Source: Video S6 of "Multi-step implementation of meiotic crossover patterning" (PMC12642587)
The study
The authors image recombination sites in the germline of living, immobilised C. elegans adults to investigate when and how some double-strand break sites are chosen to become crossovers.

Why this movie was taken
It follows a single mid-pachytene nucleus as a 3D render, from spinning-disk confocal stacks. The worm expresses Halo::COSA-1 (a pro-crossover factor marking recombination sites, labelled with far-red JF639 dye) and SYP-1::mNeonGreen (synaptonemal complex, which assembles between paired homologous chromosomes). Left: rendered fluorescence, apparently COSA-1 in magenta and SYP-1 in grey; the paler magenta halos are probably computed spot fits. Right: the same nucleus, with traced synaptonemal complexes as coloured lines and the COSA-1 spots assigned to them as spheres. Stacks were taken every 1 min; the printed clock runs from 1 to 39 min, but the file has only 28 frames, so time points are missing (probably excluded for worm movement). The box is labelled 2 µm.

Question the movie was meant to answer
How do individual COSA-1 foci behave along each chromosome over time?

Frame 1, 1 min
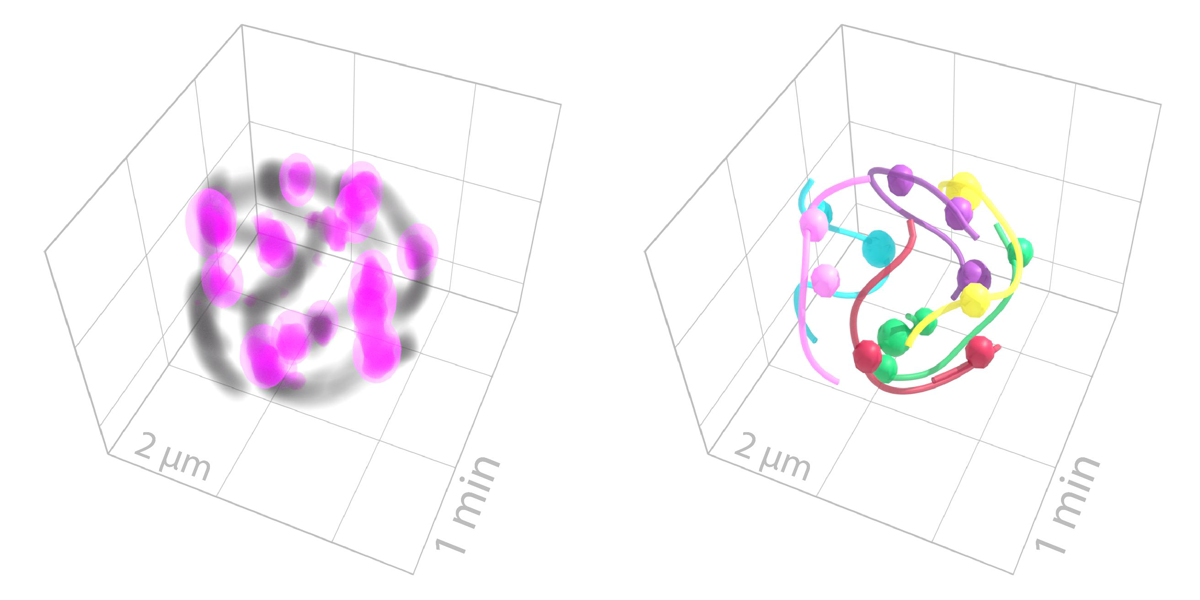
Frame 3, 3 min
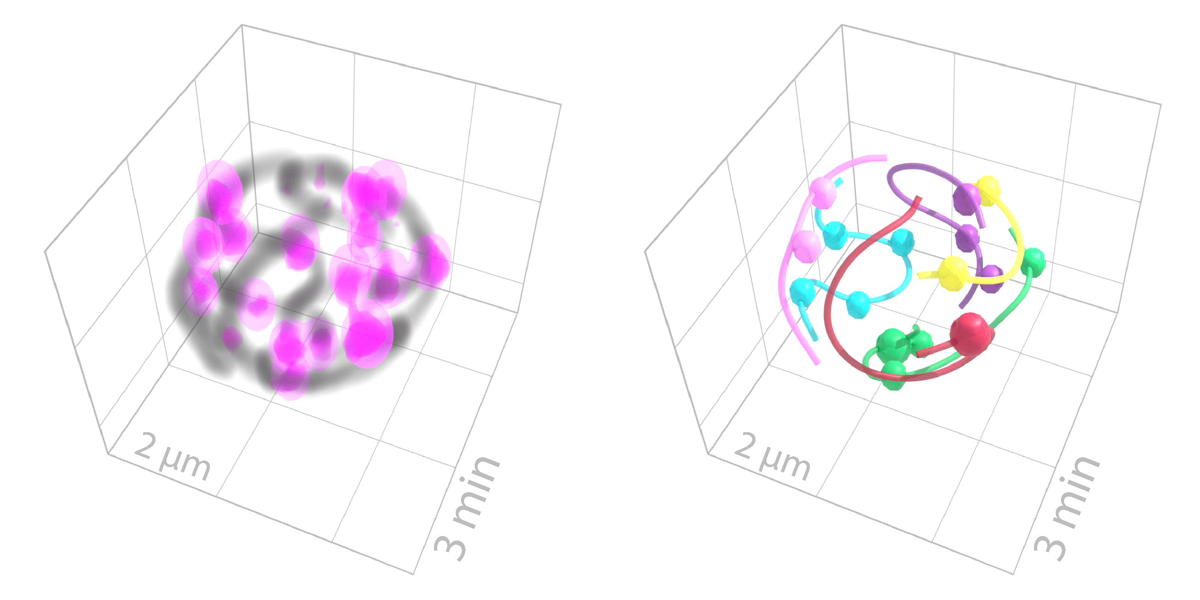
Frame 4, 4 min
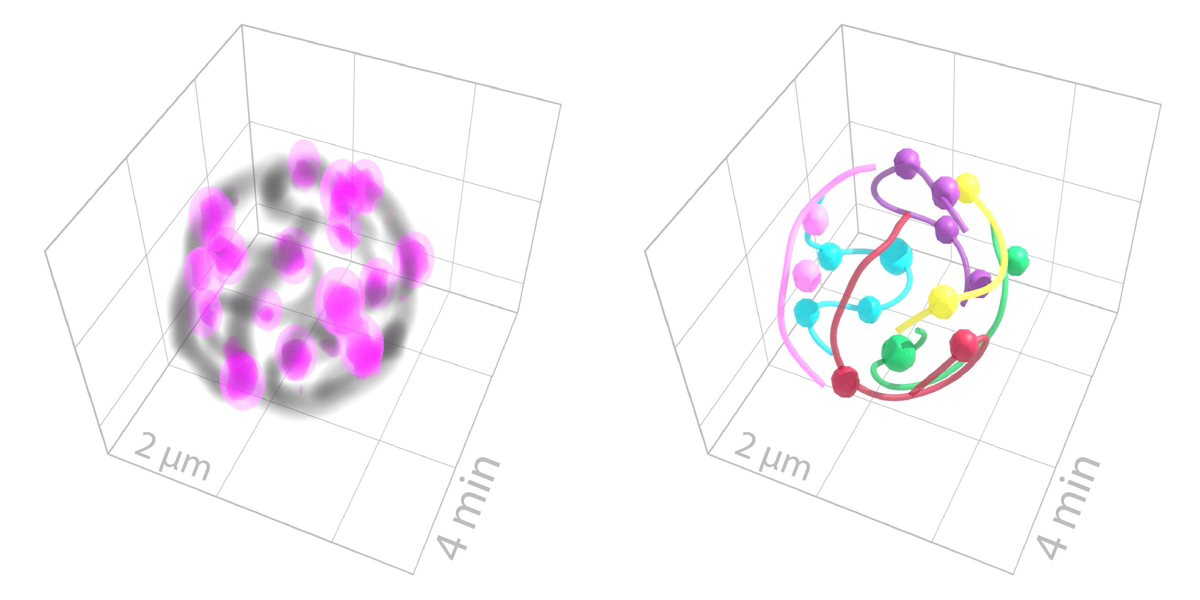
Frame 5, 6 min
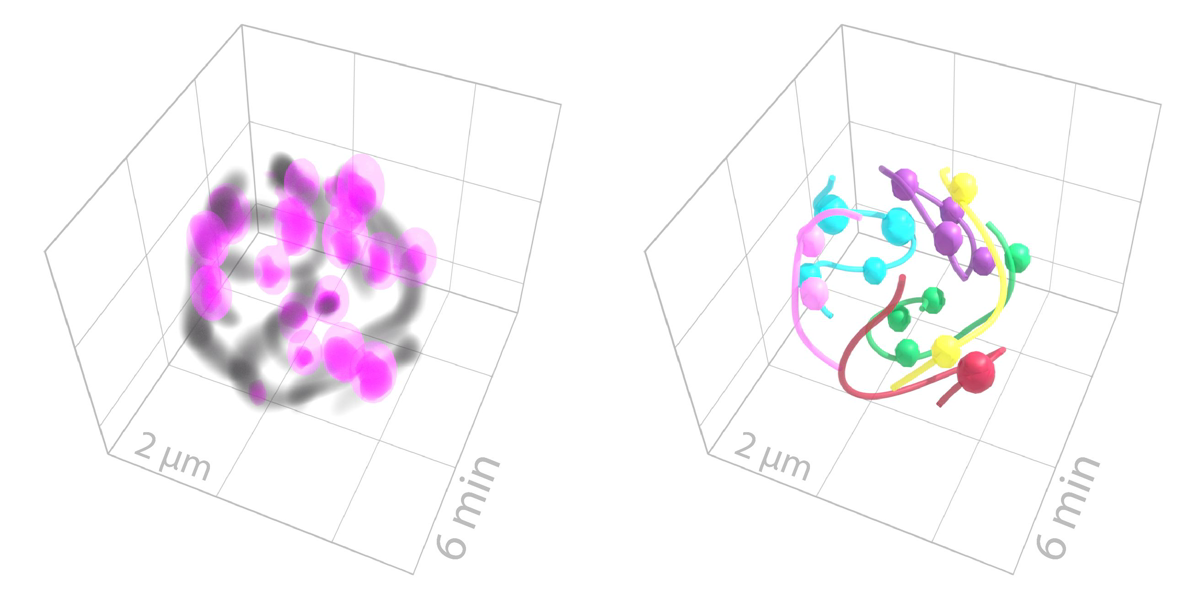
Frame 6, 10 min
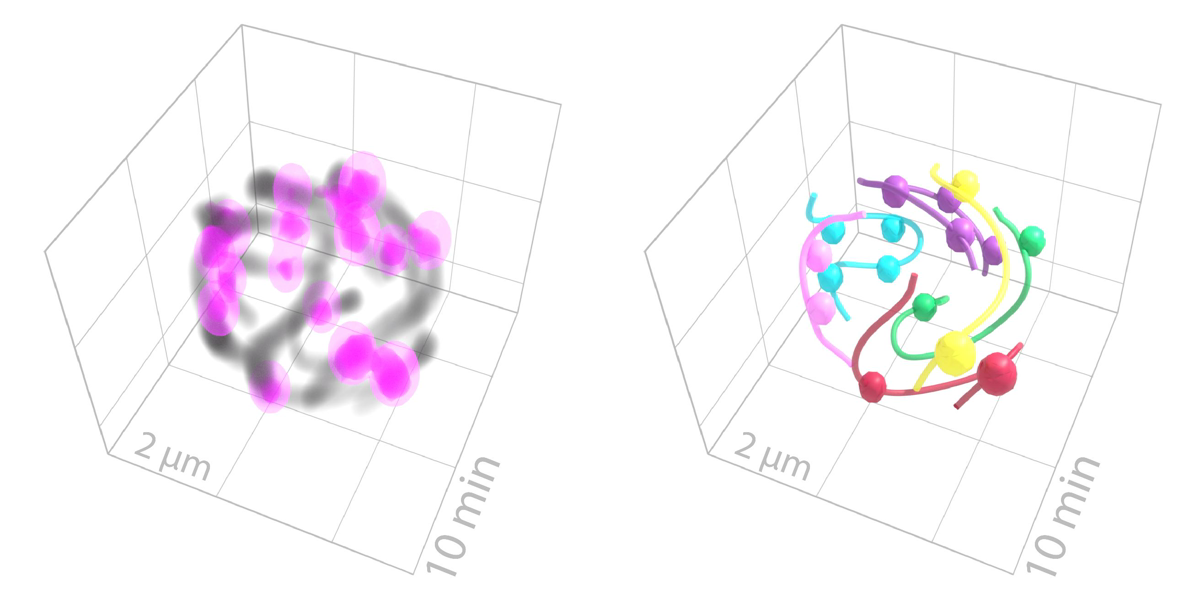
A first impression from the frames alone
COSA-1 foci blink off and on at fixed positions, as if the repair site remembers where it is. Seen: the purple fold loses its focus at 3 min and regains it at 4, is empty from about 11 to 16, filled at 17, bare at 18 and filled at 19. The red bend goes from focus to near nothing at 15 min, a speck at 16, a focus at 17, a speck at 18 and a focus at 19, at the same bend. Specks often remain below the assignment threshold, so loading looks graded rather than all-or-none. Inference: an intermediate, or a small COSA-1 nucleus, outlasts the gap and reloads. If so, losing COSA-1 is not the moment a site is abandoned, and fixed-tissue counts would undercount potential sites. A threshold effect on noisy weak foci is the main alternative.

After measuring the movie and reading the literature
Crossover-protein spots blink at fixed chromosome positions
In one worm nucleus, spots of a crossover protein drop out and return at about the same chromosome positions within minutes, which the paper itself reports as "blinking"; at one of the two sites measured, a weak residue of the spot is still visible in the gaps, so the protein may never fully leave.

What cannot be tested here comes first: there are no raw volumes, no fixed-nucleus noise control and no MSH-5 at these sites, so why the spots blink is untested. What can be said concerns two sites in one rendered nucleus.

C. elegans chromosomes start with many recombination sites, dimly marked by COSA-1, and end with one bright site per pair. The first reader saw two dim sites lose and regain COSA-1 in place. That is confirmed. The red bend is filled in 23 of 28 frames and unassigned at 3, 6, 15, 16 and 18 minutes. In ten filled frames up to 22 minutes it sits at 0.48-0.58 of the projected path. The purple fold is filled at 2, 4, 6, 10, 17, 19 and 20 minutes and empty at 3, 11, 14, 15, 16, 18 and 22. The pink site adds little.

The two sites differ in their gaps. In 5 of 5 red gaps a magenta speck without a spot fit remains at 0.48-0.55 of the path, four clear and one, at 15 minutes, only a trace lying 13 pixels off the line. The purple fold keeps weak specks or none, and is seen end-on, where resolution is worst. So at the red bend 'off' mostly means below detection. That supports graded signal and a lasting position, but weakens the idea that a site survives without COSA-1 and reloads.

Several results count against a strong reading. The emptiest red gap, 15 minutes, is a dim frame overall; the lack of dimming elsewhere in gap frames rests on five gaps; magenta halves over the movie; strong halo-less specks also occur away from the bend late in the movie; the red position drifts to about 0.6 after 24 minutes. Detection noise remains possible.

The source paper already reports the core. The movie caption says 'blinking', the text says foci disappear and reappear through transient COSA-1 association, Fig. 3B marks this nucleus, Fig. S5C plots refilling in the same arc band, and the Methods define sites by overlapping position. Video S5 shows similar flicker by eye in one mid-pachytene nucleus.

What is left is a caution from one site: some blinking may be a weak site crossing a cut-off. Intensities of the two classes overlap and their positions are not directly distinguishable (p=0.33), though interference differs, 2.3 against 4.6. The finding is real but, for this paper, ordinary.

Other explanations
1) Detection noise on constant occupancy. For: residue without a spot fit in 5 of 5 red gaps; foci with effect size below 1.1 are discarded; blinking and persistent intensities overlap (Fig. 3D). Against: haloed on-state is much larger than the specks, and other foci hold. No noise control, so 0.25 overall, 0.35 for the red bend.
2) Frame-wide loss (focus, movement, bleaching). For: 15 min is dim; magenta halves over the movie; Fig. S8 plots p-values for loss of spots, and one Halo::COSA-1 series nears significance by about 35-40 frames. Against: no significant difference in gap frames; bleaching is not reversible. About 0.05.
3) Axial resolution or trace assignment, mainly the purple fold. For: 12 of 60 SCs dropped for z-orientation; crowding by cyan, yellow and pink. Against: magenta itself is weak or missing there. 0.25 for the fold, 0.05 for the red bend.
4) New sites nearby each time. For: sites within about 0.2-0.3 um cannot be separated; Fig. S5C has late events at 0.75-0.8 rather than 0.88; red position drifts to about 0.6 after 24 min. Against: filled s.d. 0.030 and gap specks in the same range. About 0.1.

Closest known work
Nearest: PMC12642587 (source, opened): same nucleus, same phenomenon, same explanation. Left over: only the sub-threshold residue at one site (5 gaps). PMC13192651 (COSA-2 preprint, opened at passages): cites the source's COSA-1 live imaging; numerous faint foci before six bright; no blinking data of its own in passages seen. PMC9173770 (CDK-2/MSH-5, opened at passages): 7-17 early CDK-2 foci colocalising with dim COSA-1 in fixed nuclei; no time axis. PMC11077092 (COSA-1 complex, opened at passages): fixed localisation; no minute-scale dynamics. PMC5384771 (abstract only): SC dynamics, not COSA-1 foci.

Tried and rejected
Frame-wide dimming as cause of red gaps: not detected, n=5. Duplicate frames: none. My first statement that the 3 min speck sits upstream of the bend: withdrawn after measuring it at 0.50. Red arc position after 33 min: path tracing failed or unreliable, discarded. Purple arc length: hidden by yellow and refolding, so fold-tip distance used. Halo-less specks as a unique sign: weak ones occur elsewhere, and strong ones (97-113) appear away from the bend at 27, 29, 31 and 36 min. Video S4 as a positional test: no trace.

